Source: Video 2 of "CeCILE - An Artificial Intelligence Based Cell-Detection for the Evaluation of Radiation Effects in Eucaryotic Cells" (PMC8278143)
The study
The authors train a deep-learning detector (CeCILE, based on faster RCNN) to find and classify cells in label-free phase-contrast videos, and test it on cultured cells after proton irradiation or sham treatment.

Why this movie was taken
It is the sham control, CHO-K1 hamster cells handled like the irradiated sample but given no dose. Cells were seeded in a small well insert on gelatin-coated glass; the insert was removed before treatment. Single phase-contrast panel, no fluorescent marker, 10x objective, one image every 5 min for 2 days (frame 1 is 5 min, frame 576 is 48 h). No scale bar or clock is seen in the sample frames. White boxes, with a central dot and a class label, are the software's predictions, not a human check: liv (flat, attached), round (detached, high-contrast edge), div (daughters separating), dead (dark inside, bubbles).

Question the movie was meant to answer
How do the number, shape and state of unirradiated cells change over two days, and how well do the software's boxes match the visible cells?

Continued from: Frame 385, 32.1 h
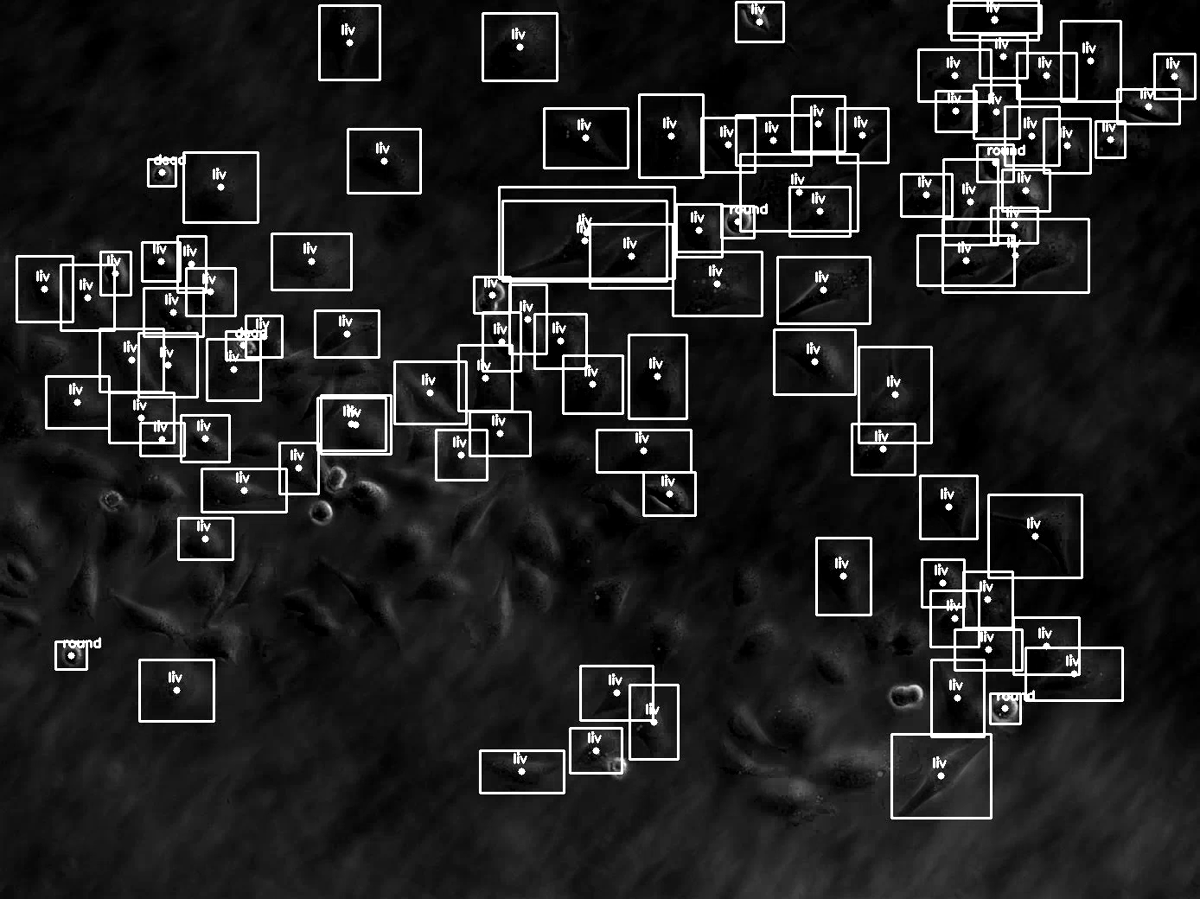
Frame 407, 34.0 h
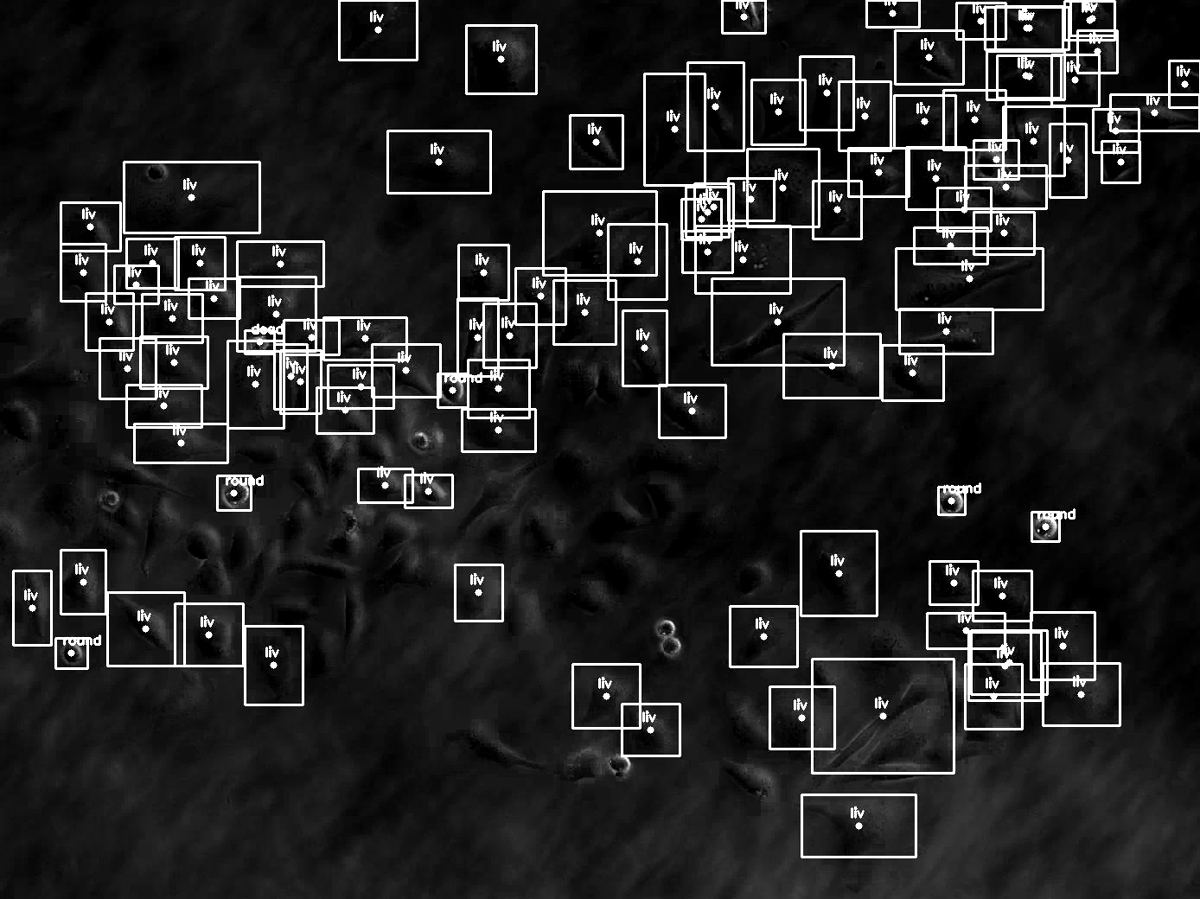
The sham culture enters another burst of division, densest in the largely unboxed central-left band. There, one ball seen at 33.1 h is a touching pair by 33.4 h and flattening soon after. A second, just rounded at 32.7 h, gives way to two flattening bodies by 33.4 h. In the central group, a cell flat at 33.1 h is a ball by 33.4 h, two bodies by 33.6 h and flat again now. Such short rounding still argues against checkpoint delay. An unboxed ball below centre has just become a touching pair, while two cells above the lower-right group, one of them broad, have pulled into balls, probably through cortical contraction; their cleavage is still to come.

The compact trio in the band becomes a tight clump, then leaves a rough, speckled remnant: probably blebbing death in some, although overlapping divisions could contribute. By contrast, the bright oval just below centre elongates from about 33.0 h and is spreading by 33.7 h, without daughters, so prolonged rounding is not always terminal. The speckled left-cluster cell has now failed to respread for over seven hours, further favouring arrest or death. The lower-left round body's brief "dead" label reverts, so it proves nothing.

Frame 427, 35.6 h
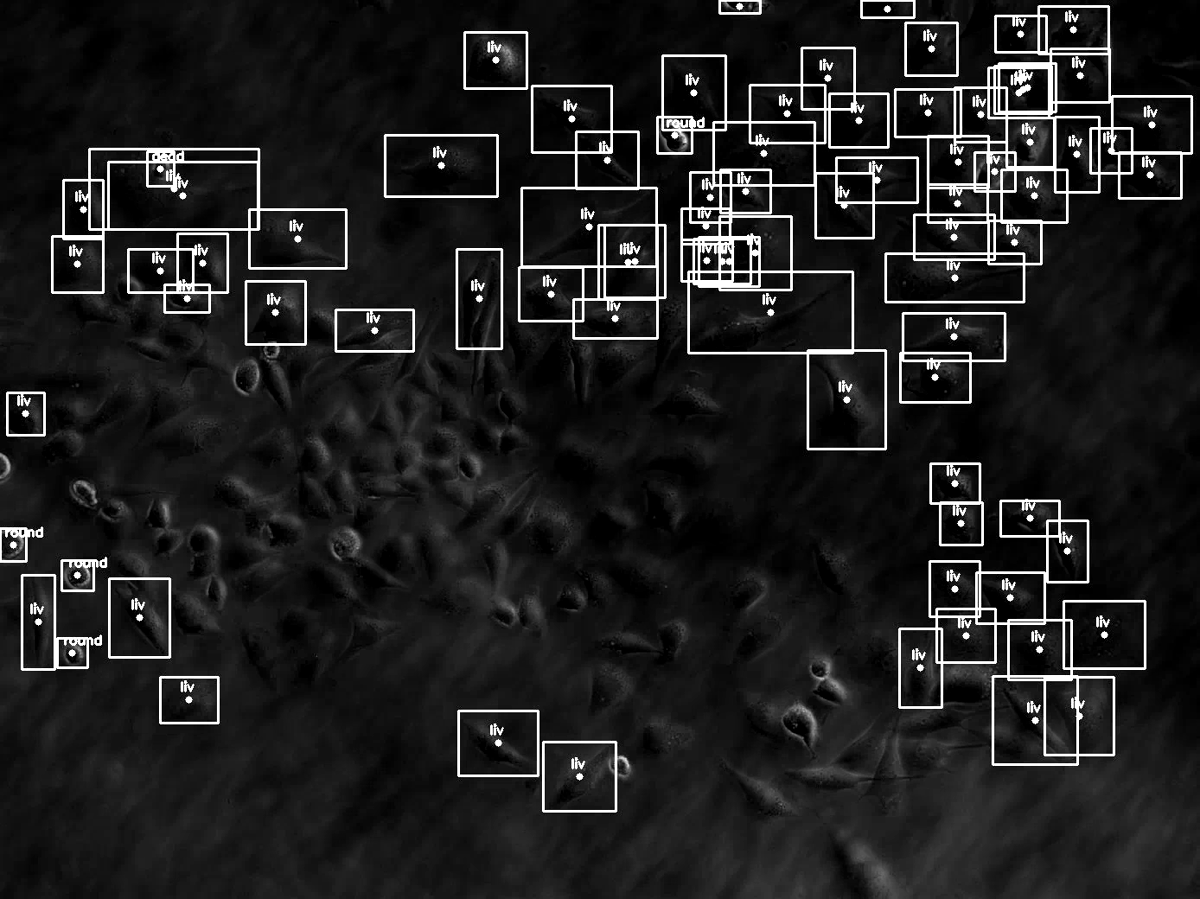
The sham culture keeps dividing quickly even as the central-left band fills with touching cells, so local crowding has not visibly stopped the cycle. Both balls above the lower-right group become two cells, flat by 34.8 h, confirming that they were mitotic. A round cell in the band is paired by 34.6 h; a lower-left ball goes from 34.8 h to a pair at 35.1 h, then flattens. Below centre, another ball at 35.1 h is two-lobed by 35.4 h and flattening now. Near the lower-right spindles, a cell round at 35.4 h is already paired, while its neighbour is a teardrop with a retained tail, probably contracting before its adhesions fully release.

The band's rough remnant persists as a compact, speckled ball, and the left-cluster speckled body has stayed compact for about nine hours, so arrest or death remains likely in both. The small upper-left body now keeps its dead label for an hour, making death more plausible there.

Much of the left cluster loses its boxes despite visible cells, so the lower count is missed detection.

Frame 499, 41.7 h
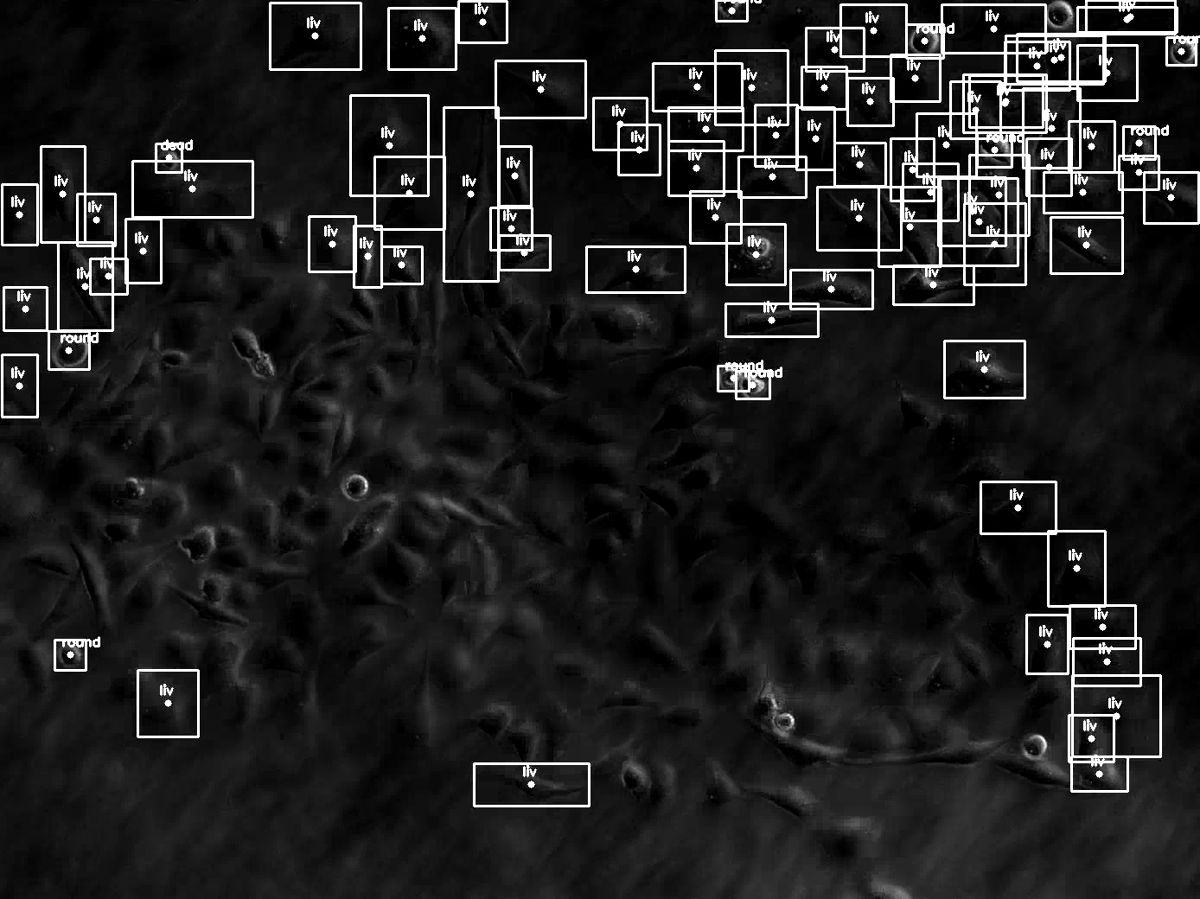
The sham culture keeps dividing as its separate groups merge into a looser, nearly continuous layer. In the right-of-centre gap, one cell is flat at 39.7 h, round at 40.7 h and replaced by two elongated cells now. Just below, a flat cell at 40.7 h gives way to a compact pair. Two unboxed balls and a touching pair farther down at 40.7 h are gone now, probably respread. Mitosis thus still finishes within an hour or two, consistent with an unblocked cycle. Daughters and migrating cells probably fill the central space together, while lower-right cells stretch into a long, aligned strand.

Some cells still fail. One in the upper-right group turns compact and granular by 38.7 h and stays so while its label runs round, div, dead, liv: probably blebbing death or arrest. The teardrop cell I read as contracting for release leaves compact, shrinking bodies without clear respread daughters, so failure now looks likelier.

The lower-left layer remains almost wholly unboxed, so box counts miss much of this growth.

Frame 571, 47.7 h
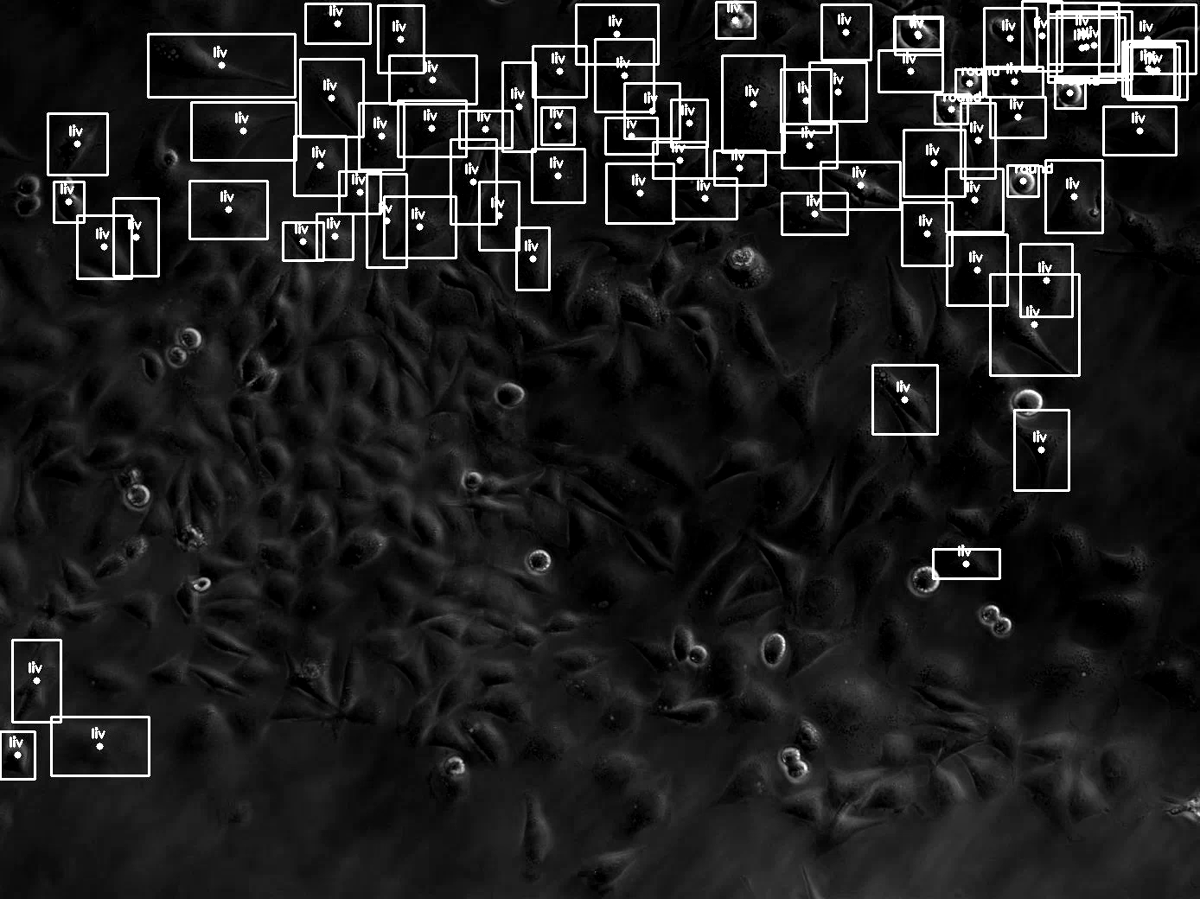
By the end of the recording, the sham culture has filled most of its open substrate while still dividing, so crowding has not yet visibly stopped the cycle. The left and central layer packs into smaller, closely fitted cells, and elongated cells occupy the right-hand gap, probably through crawling and division together. A ball appears there by 43.7 h and is gone an hour later, with two spread cells nearby that may be its daughters. The lower-right strand breaks up by about 44.7 h into separate spreading cells, so its alignment was temporary.

Bright balls and touching pairs keep appearing and mostly vanish within an hour or two, consistent with normal mitosis. About a dozen are present now, nearly all unboxed, and none is called div, so the detector misses both growth and division.

The granular upper-right cell never respreads, and the small upper-left body stays compact and is called dead until about 46.7 h: isolated arrest or death, probably background failure rather than a general response.

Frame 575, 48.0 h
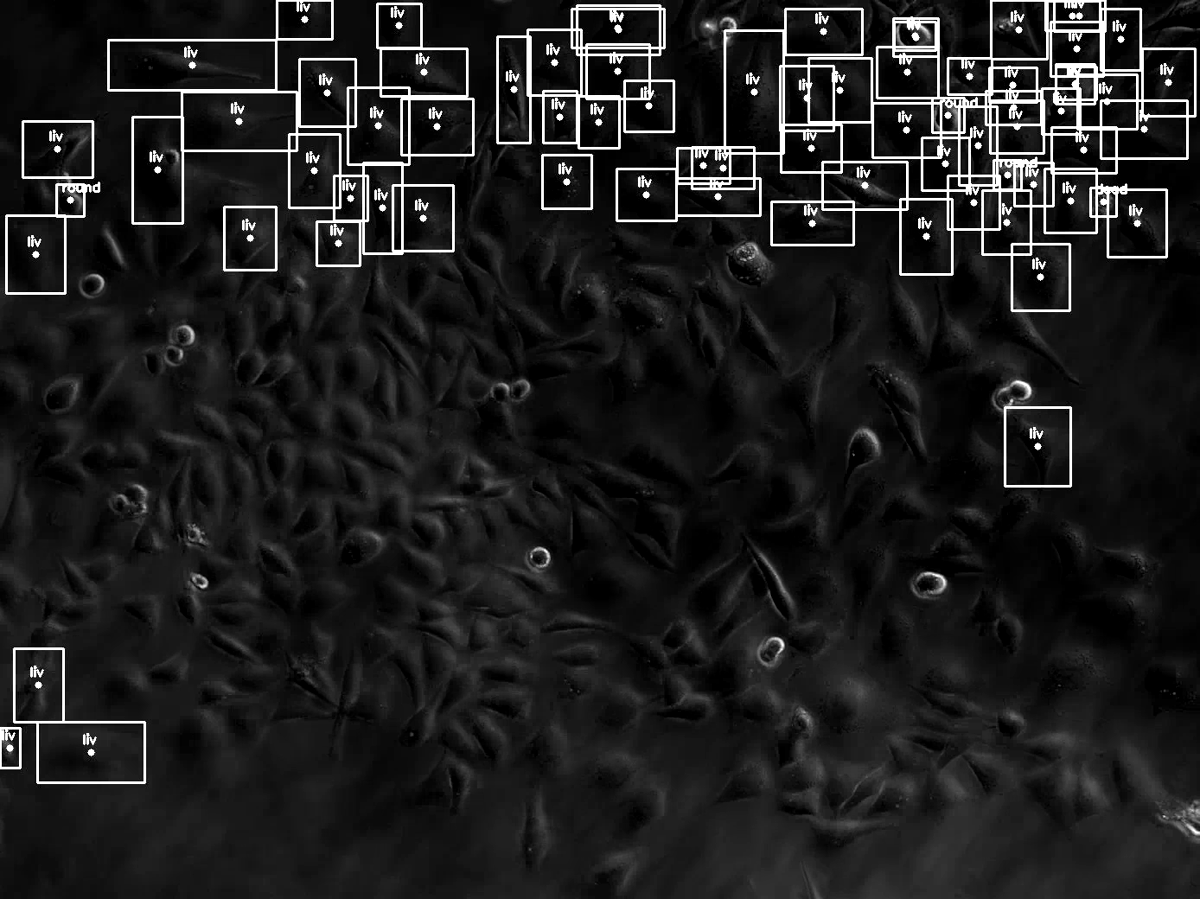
Sham cells end the recording still in mitosis, with several steps visible within twenty minutes. The ball in the right-hand gap stays single to 47.9 h and is two touching lobes five minutes later, a speed that fits actomyosin-ring cleavage after anaphase. A central ball pairs by 47.9 h. Two lower-right balls lengthen, one now pinched at its middle, probably in anaphase or early cytokinesis. Another cell, still flat at 47.9 h, has become a bright teardrop with a retained tail, probably starting to round as its adhesions loosen. Meanwhile two lower-right pairs lose their bright rims within five to ten minutes, as daughters begin to flatten.

A large cell above this gap keeps its granular surface and bright inner body, so stress or failing division is possible.

The culture thus remains proliferative at 48 h despite crowding. None of these divisions is labelled div, and most are unboxed at the end, so the boxes cannot measure the final population or its mitotic fraction.

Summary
CHO-K1 cells grip gelatin through adhesions and spread by actin protrusion. To divide, they loosen these adhesions and round up, probably through cortical actomyosin, then cleave and respread. At 0.1 h the culture is sparse, with about 55 boxed cells, many compact. Most hold still for the first hours, and several spread only from about 7 h, so much early rounding was probably weak adhesion after handling. The first clear cleavage comes at 4.2 h, further ones near 6.0 and 10.8 h, and round-pair-respread sequences are frequent from about 12 h. Even stretched spindle cells ball up and divide at 21-22 h. Bursts of division follow near 26 and 34 h, many taking under an hour from rounding to pairing, consistent with an unblocked cycle, although chromosomes are not visible. One lineage, dividing near 17.5 and again at 29.2 h, takes about 11.7 h per cycle. Daughters crawl apart and refill open substrate, so the groups merge by about 42 h into a nearly continuous layer that is still dividing at 48.0 h. A few divisions look abnormal, and a few cells stay compact and speckled for hours, probably arrested or dying.

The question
The movie answers this partly. It clearly shows unirradiated cells multiplying, shifting from compact to mostly spread shapes, and continuing mitosis, with little apparent death (0.1, 4.2, 10.8, 25.6 and 48.0 h). True counts, mitotic fraction and death rate remain unmeasured. The boxes follow well-separated spread cells fairly well, but they double up in crowded groups, and their labels flicker. The div label catches some real cleavages (4.2, 26.0 and 30.1 h) but misses most touching daughters, and it sits for hours on one lower-left cell that never separates. Several dead calls revert. Flat central cells lack boxes at 25.6 h, and a whole central-left band at 32.1 h. By 48.0 h, boxes cover mainly the upper cells while most of the layer and its bright mitotic cells are unboxed. From this sham movie alone, no dose effect can be judged.

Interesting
First, long spindle cells round up fully, and one daughter soon lengthens again (21-24 h); some other rounding cells keep a tail. Residual adhesions or retraction fibres may preserve the mother's axis. The rounding is clear, but inherited shape is a guess. Imaging paxillin and actin, and measuring mother and daughter axes on uniform and patterned gelatin, would test it.

Second, some mitoses fail without dose. Two balls split into three bodies (12.5 and 21.1-21.4 h). In the second case two products apparently merge again by 23.3 h, and the small third body stays compact and is later called dead. Tripolar spindles would explain both; they are reported in under 3% of unheated CHO mitoses (PMC6721694). The left-cluster speckled cell also stays compact for about nine hours from 26.4 h. I am fairly confident that these are abnormal, but not of the cause. Labelled histone and centrosomes, a caspase-3 reporter and a membrane-integrity dye would separate multipolar division, arrest, apoptosis and lysis.

Third, long rounding is not always failure. A body right of centre, mostly round since the start, splits at 26.7 h, and its compact half spreads only near 33.7 h. Divisions also seem to come in bursts and persist in the crowded layer, so contact inhibition may be weak or not yet reached. Confidence is low for synchrony, moderate for continued division. FUCCI lineage tracking with local density measurements beyond 48 h would test both.

